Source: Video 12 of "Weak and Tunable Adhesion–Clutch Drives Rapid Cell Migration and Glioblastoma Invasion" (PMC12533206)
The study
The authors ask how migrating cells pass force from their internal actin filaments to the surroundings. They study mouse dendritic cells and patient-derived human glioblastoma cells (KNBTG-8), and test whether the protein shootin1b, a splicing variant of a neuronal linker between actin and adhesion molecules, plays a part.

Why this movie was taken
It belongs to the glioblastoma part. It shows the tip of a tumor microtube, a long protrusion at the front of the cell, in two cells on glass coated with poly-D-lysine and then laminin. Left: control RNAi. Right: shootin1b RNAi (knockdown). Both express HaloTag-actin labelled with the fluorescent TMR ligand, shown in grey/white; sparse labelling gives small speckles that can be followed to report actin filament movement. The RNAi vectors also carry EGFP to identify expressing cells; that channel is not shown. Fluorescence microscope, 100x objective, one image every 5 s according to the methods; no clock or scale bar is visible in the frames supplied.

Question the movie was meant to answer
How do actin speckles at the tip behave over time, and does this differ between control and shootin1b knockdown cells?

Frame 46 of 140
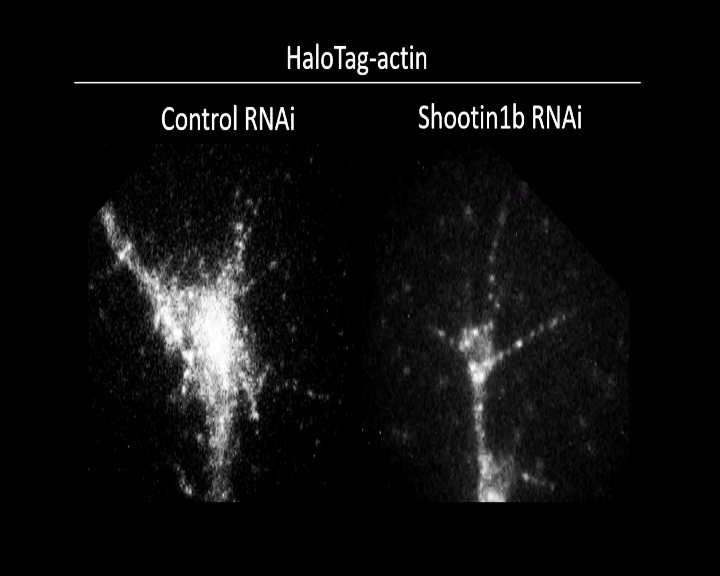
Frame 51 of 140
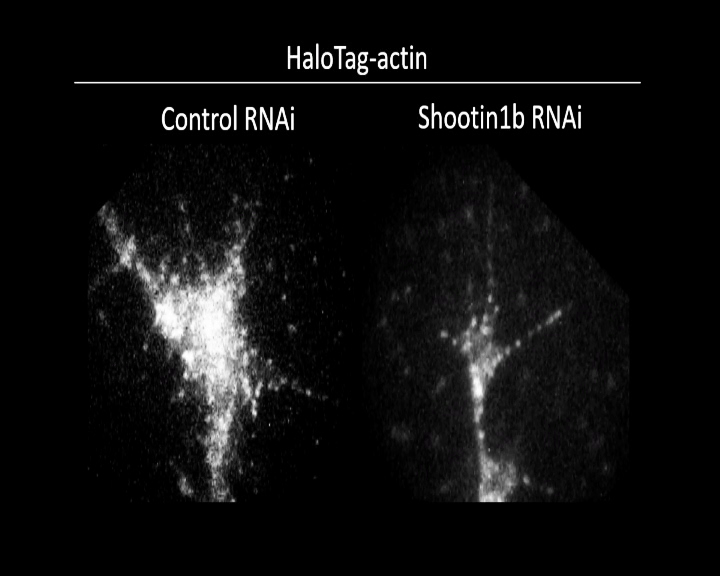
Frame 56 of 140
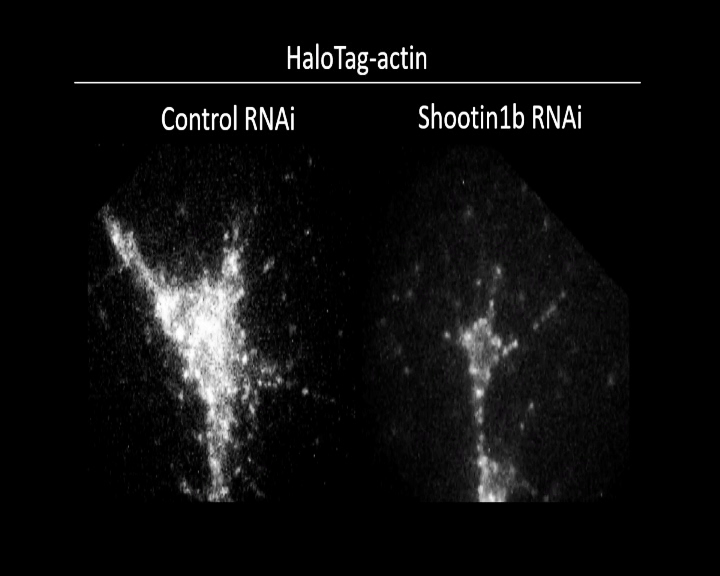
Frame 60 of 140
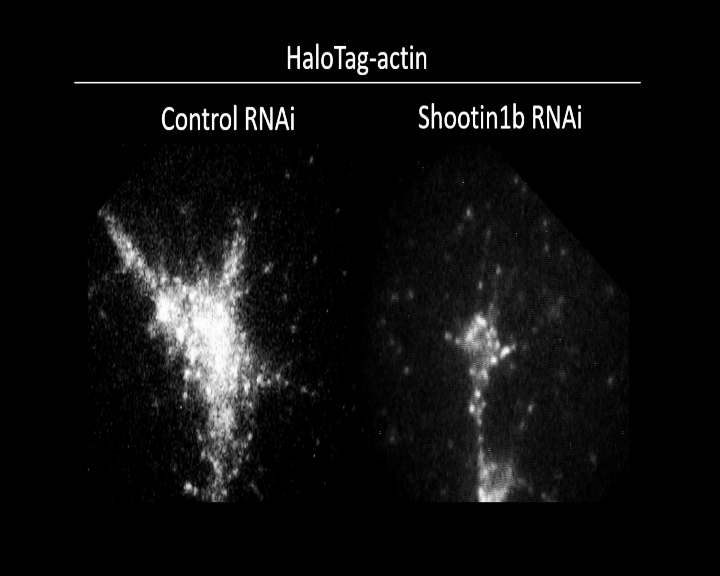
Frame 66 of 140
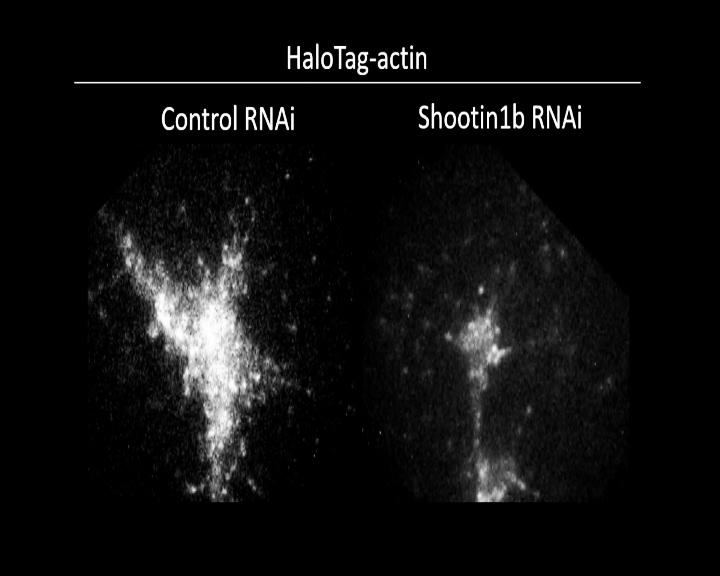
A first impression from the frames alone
Unequal exposure counts could hide or reverse the speed comparison. Speckles move at similar steps per video frame, but my summary counted about 40 distinct control exposures and nearly 60 knockdown exposures over a similar run of frames. The knockdown also changes at frame 42 while the control still looks like its opening image. If every exposure is 5 s and magnification is equal, the control would move farther per real second. That is the opposite of a weakened clutch in the knockdown. The coarser control grain suggests magnification may differ, and interlaced blending may distort the exposure count, so the direction is open.

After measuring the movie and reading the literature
Side-by-side cell movies play at different rates
In this one movie the control panel steps through about 42 pictures while the knockdown panel steps through about 57 in nearly the same playing time, so speeds seen by eye are not a fair comparison, but without a scale for the knockdown panel the movie cannot show which of these two cells has the faster actin flow.

If shootin1b knockdown loosens the grip between actin and adhesions, actin should slide backward faster, and the paper cites this movie for that. What cannot be tested comes first: the knockdown panel has no scale, and the raw stacks with their time stamps were not available. The movie therefore cannot rank the two cells.

The two panels do not keep the same clock. I separated the interlaced fields and grouped those showing one exposure. An empty gap divides changes within an exposure from changes between exposures, so the count does not depend on a finely chosen cut. The control plays about 42 exposures and the knockdown about 57 over nearly the same frames. The knockdown starts one frame earlier. The large mismatch is absent in Video 13 (57 and 59 changes, dependent on the cut) and mild, about 8%, in Video 7: 0 of 2 movies repeat it.

Kymographs per exposure show inward flow in both cells. With all tracks (23 and 22), speed per video frame is the same, 0.69 and 0.68 px. Per exposure it is 1.33 and 0.92 px, p=0.19; leaving out a nearly stationary left process gives 1.77 and p=0.003, but that is a choice made after seeing the data. Some short tracks also arise in time-shuffled data.

Fig. 6E ties the control panel to micrometres, within about 20%. At 5 s per exposure the control flows at 1.6-2.1 um/min, near the published 1.7. At the same scale the knockdown would flow at 1.2. It is faster only if its pixels are about 1.3 times larger (0.76-2.06), or 1.76 times by the selected tracks. The reader's coarse-grain cue is present in the opening still, disappears in playback, and is opposed by sharp points and speckle widths. Magnification stays open.

So the observation is confirmed in this movie. That playback hides a fair speed comparison is supported; that it reverses the biology is not shown. Editing stacks of different length to one clip length is my inference (0.85); a shorter knockdown interval remains possible (0.1), although Methods states 5 s.

The paper's claim rests on 21 speckles from 19 control cells and 19 from 14 knockdown cells (Fig. 6F), which I could not remeasure and do not dispute. Earlier neuronal work with the same assay expects the same direction (PMC6080949). What remains is a caution about one video: read no speed difference from it until interval and scale are given for both panels.

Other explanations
1) Knockdown panel less magnified, so its flow is truly faster, as the paper says. FOR: finer grain in the knockdown opening still (x autocorrelation at 1 px 0.47 vs 0.72); pooled data in Fig. 6F. AGAINST: grain nearly equal in playback (0.64 vs 0.62); narrow hot-pixel-like points no smaller in knockdown (y FWHM about 1.8-2.5 vs 1.3-1.9, six sharpest in each); larger knockdown speckles (4.5 x 6.9 vs 3.5 x 5.6 px, n=286 vs 251 fits). Defocus or speckle size could explain the last. About 0.4.
2) Equal or higher knockdown magnification, so this knockdown cell is slower or no faster. FOR: fewer px per exposure; point and speckle sizes. AGAINST: one cell each; p=0.19 with all control tracks; opening grain. About 0.35. The remaining 0.25 is undecided.
3) Shorter knockdown interval, panels in step in real time. FOR: both stop within a few frames. AGAINST: Methods gives 5 s for glioblastoma cells. About 0.1.
4) Miscount from interlacing or dropped exposures. AGAINST: empty gap in frame-change values, steady cadence, near-60 counts in Video 13. FOR: the drop test is weak. About 0.05.

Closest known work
Nearest opened: PMC12533206 (source): pooled flow speeds say knockdown is faster; playback rates are not reported. PMC6080949 (opened in passages; same lab's assay in neurons): blocking shootin1a-L1 coupling raises flow on 5 s kymographs; same expected direction, different cell and perturbation, no playback issue. PMC5458120 (opened in passages): actin-flow kymographs in U251 glioma against stiffness, no shootin1. Search hits not opened: PMC10875621 (DCC adhesion-clutch), PMC9178357 (frame rate and cilia beat measurement). What is left as new is only the count of unequal playback in this one video; it is a presentation fault, not biology. Five searches found no report of it.

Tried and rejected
Blend model: fields as mixes of neighbours did not fit (0 accepted). Vertical sub-pixel shift did not explain the half-size changes; the difference image shows fine-grain change only, read as comb pairs of one exposure. Grain as a magnification ruler (1.75 times in the opening still) was dropped because playback grain, sharp points and speckle widths disagree. Power spectra showed no camera-pixel notch. Omitting the left control process makes the per-exposure difference clear (p=0.003) but is a post-hoc choice; with it p=0.19. Pixel stretch was corrected before final speeds, where p=0.30 (all), 0.01 (left omitted), 0.03 (moving only).

